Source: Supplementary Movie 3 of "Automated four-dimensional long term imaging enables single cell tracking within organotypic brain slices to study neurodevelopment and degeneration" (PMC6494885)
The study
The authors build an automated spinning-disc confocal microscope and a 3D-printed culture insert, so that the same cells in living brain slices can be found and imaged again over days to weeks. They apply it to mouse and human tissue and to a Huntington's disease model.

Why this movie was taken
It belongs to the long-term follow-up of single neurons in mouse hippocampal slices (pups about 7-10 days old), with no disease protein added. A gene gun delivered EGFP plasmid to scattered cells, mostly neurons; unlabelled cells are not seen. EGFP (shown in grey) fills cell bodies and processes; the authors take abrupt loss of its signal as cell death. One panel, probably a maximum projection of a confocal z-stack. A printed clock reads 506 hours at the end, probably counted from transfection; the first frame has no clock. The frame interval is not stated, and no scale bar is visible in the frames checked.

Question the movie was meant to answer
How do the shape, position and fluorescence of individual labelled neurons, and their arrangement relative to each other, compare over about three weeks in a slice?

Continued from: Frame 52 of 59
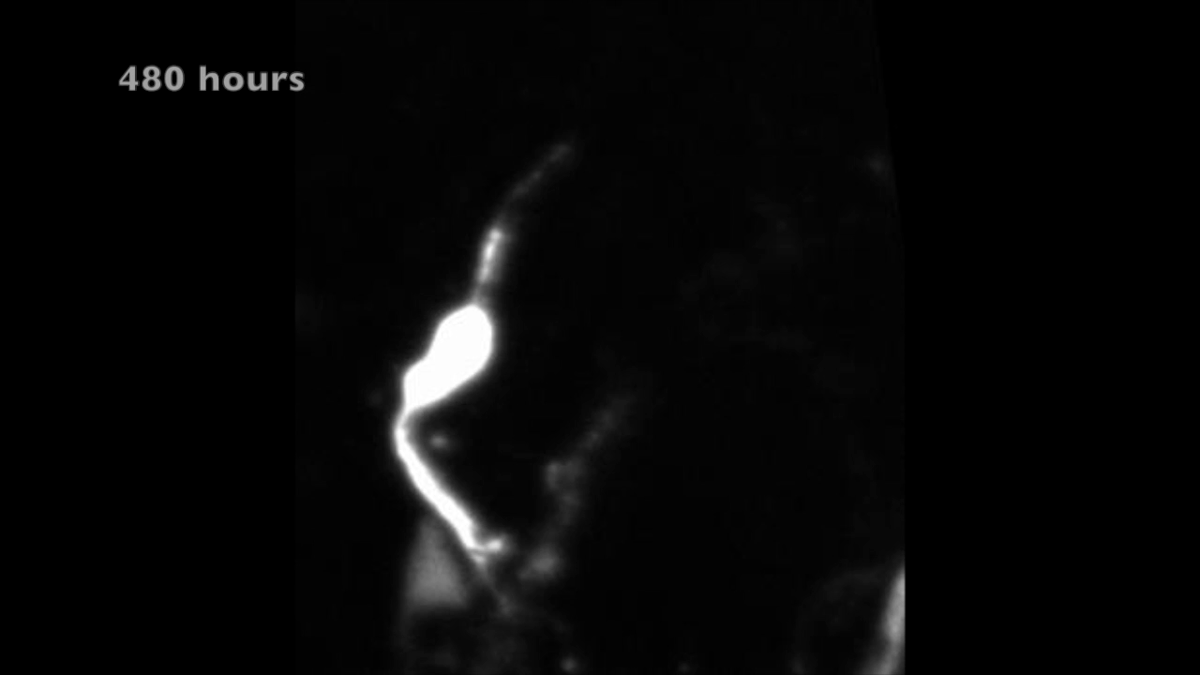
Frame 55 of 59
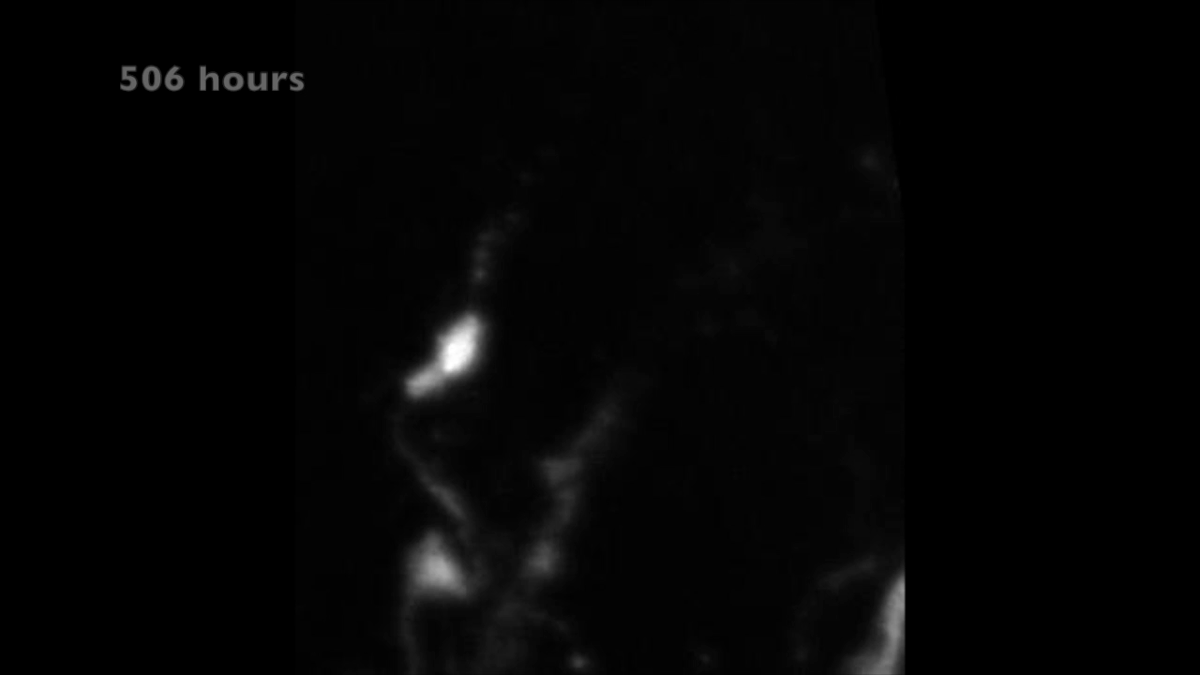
The pyramidal-like cell is now probably degenerating. In one step near 506 hours, its soma shrinks to a small, pinched body and loses much of its EGFP. The basal process fades by roughly four-fifths to a thin thread without its visible fork, and the apical dendrite breaks into a row of faint dots. Together, shrinkage and beading fit cytoskeletal breakdown and loss of cytoplasm, but EGFP persists in the soma, so complete rupture and death are not shown. Falling expression or a depth shift could contribute. The wedge-shaped body beside it keeps its overall signal, with a brighter peak, and its descending process persists, so it is probably a separate surviving neuron, and lower gain alone is unlikely.

The compact neighbour's remaining spot nearly disappears, making its loss more likely than another temporary fade. The elongated cell's soma does not return, but its trail keeps nearly the same brightness and looks more continuous, so my reading of it as fragmenting debris is less secure; a thin surviving neurite, possibly another cell's, could also explain it.

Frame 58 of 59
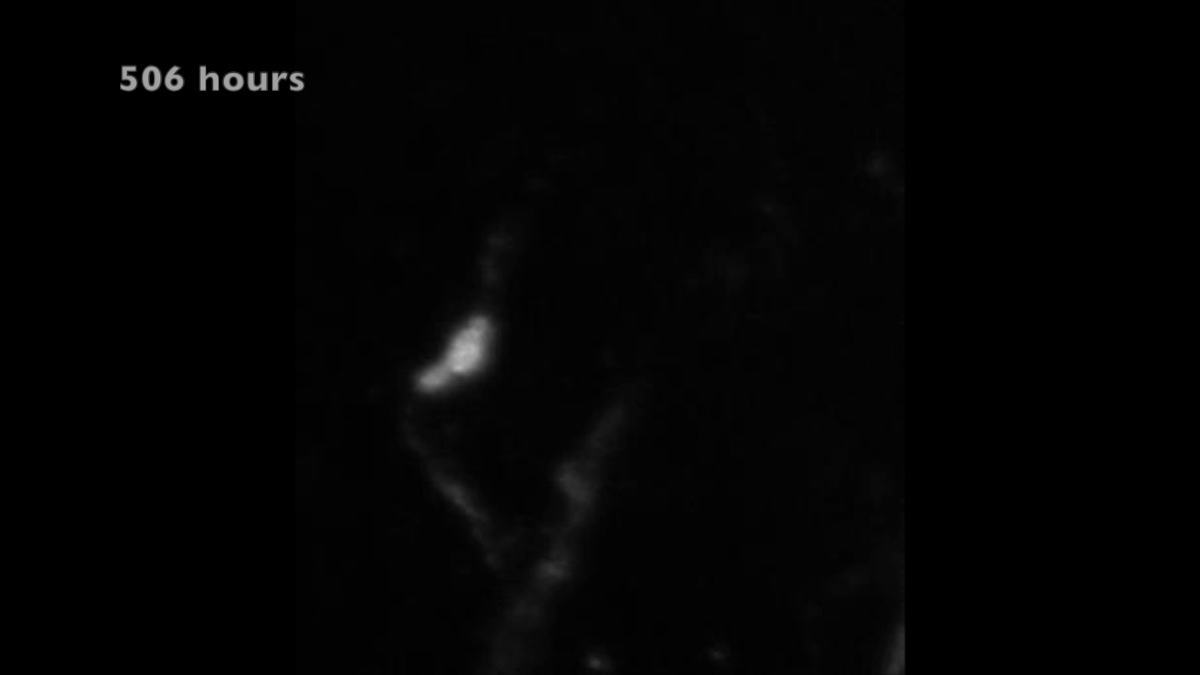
The wedge-shaped neuron has probably died: it loses its soma and descending process in one step, leaving no visible trace, so calling it a survivor was premature. The pyramidal-like cell and the fainter trail also dim, each by about a quarter, so lower overall signal may contribute, but the wedge falls to background while the much weaker trail persists, which points to selective loss. Membrane rupture would release EGFP this abruptly, though a depth change is possible. The neuron at the field edge also nearly disappears with its arching process; the field shifts by less than a fiftieth of its width toward that edge, so displacement out of view could explain only part of this.

The pyramidal-like cell still holds EGFP in its pinched, now grainier soma, so its membrane has probably not fully ruptured. Its basal process remains a thin thread and its apical dots blur and weaken, so degeneration remains likely but unproven. The elongated cell's former trail is dimmer yet straighter and more continuous, favouring a persisting neurite over loose debris, though whose is unclear.

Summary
Scattered neurons in this hippocampal slice make their own EGFP, so brightness tracks expression, cytoplasmic volume and membrane integrity. From the unclocked start to 72 hours, the main cells kept intact processes, the pyramidal-like cell filled strongly and the compact neighbour's soma moved beside it. By 240 hours the pyramidal-like soma had shifted along its thick dendrite, leaving a thin basal process. Past 432 hours that process was thicker with an extending tip, while a new branch appeared and had shrunk to a tuft by 456 hours. The compact neighbour faded and recovered. By 480 hours the elongated cell was filled brightly but bore a sphere beside its soma.

Around 480 to 506 hours the elongated cell and the neighbour lost most of their EGFP, probably by dying. At 506 hours the pyramidal-like cell's soma was pinched and dim with a broken dendrite, and a wedge-shaped neuron then vanished. The movie is only 20 images, each held for about three frames, so they are about a day apart on average; the stillness between steps is not cellular rest, and each sudden change could have taken hours. The printed times overlap image changes, so they date events only roughly.

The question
The movie answers it partly. The pyramidal-like and elongated cells can be followed to 480 hours by their shape and shared crossing (frames 1, 19, 43 and 49). Their overall arrangement persists while individual parts move: the neighbour's soma shifts about two of its own diameters by 72 hours and only partly returns, and the pyramidal-like soma moves about half its length against the drift of its neighbours by 240 hours. EGFP generally rises to 480 hours, then falls in three steps from frame 52. At the first of these the whole field shifts and turns, yet the surviving soma and fainter trail keep roughly their former arrangement, so the trail may be the elongated cell's remnant. Saturation, depth, possible gain changes, the missing scale bar and the single projection prevent reliable measurement. Deaths remain probable, and some late identities are uncertain.

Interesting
The sphere beside the elongated cell's soma appears, rounds up and precedes its signal loss. It could be a terminal bleb and an early warning of death; dendritic beading elsewhere can be transient or a precursor of injury (PMC12502544). I am moderately confident, although a second rounded cell is possible. Hourly z-stacks with a membrane marker and a death dye would test this.

The pyramidal-like soma moves along its own dendrite by 240 hours, and its basal process later thickens. This could be somal translocation with redistributed cytoplasm, a movement reported for differentiated granule cells in kainate-treated slices, where untreated cells stayed in place over 8 hours (PMC4963407). My confidence is low to moderate, because tissue flattening or tilt could mimic it. Nuclear labelling with fixed tissue landmarks would separate these, and microtubule or myosin inhibitors could then test the mechanism.

Several neurons fade after the elongated cell and neighbour brighten. The paper's other hippocampal movie (Supplementary Movie 2), also 20 images, has a bright-signal area that likewise peaks at its seventeenth image and then falls by about two-fifths, though most bright cells persist; here the fall is almost complete. If the two series share their imaging days, which I cannot confirm, part of the late rise and fall could come from shared culture stress, imaging or signal changes, and the field's displacement as the losses begin suggests mechanical disturbance or tilt as another cause. I am confident of the dimming but not its cause. Comparing slices imaged often or rarely, with fluorescence standards and death dyes, would help.

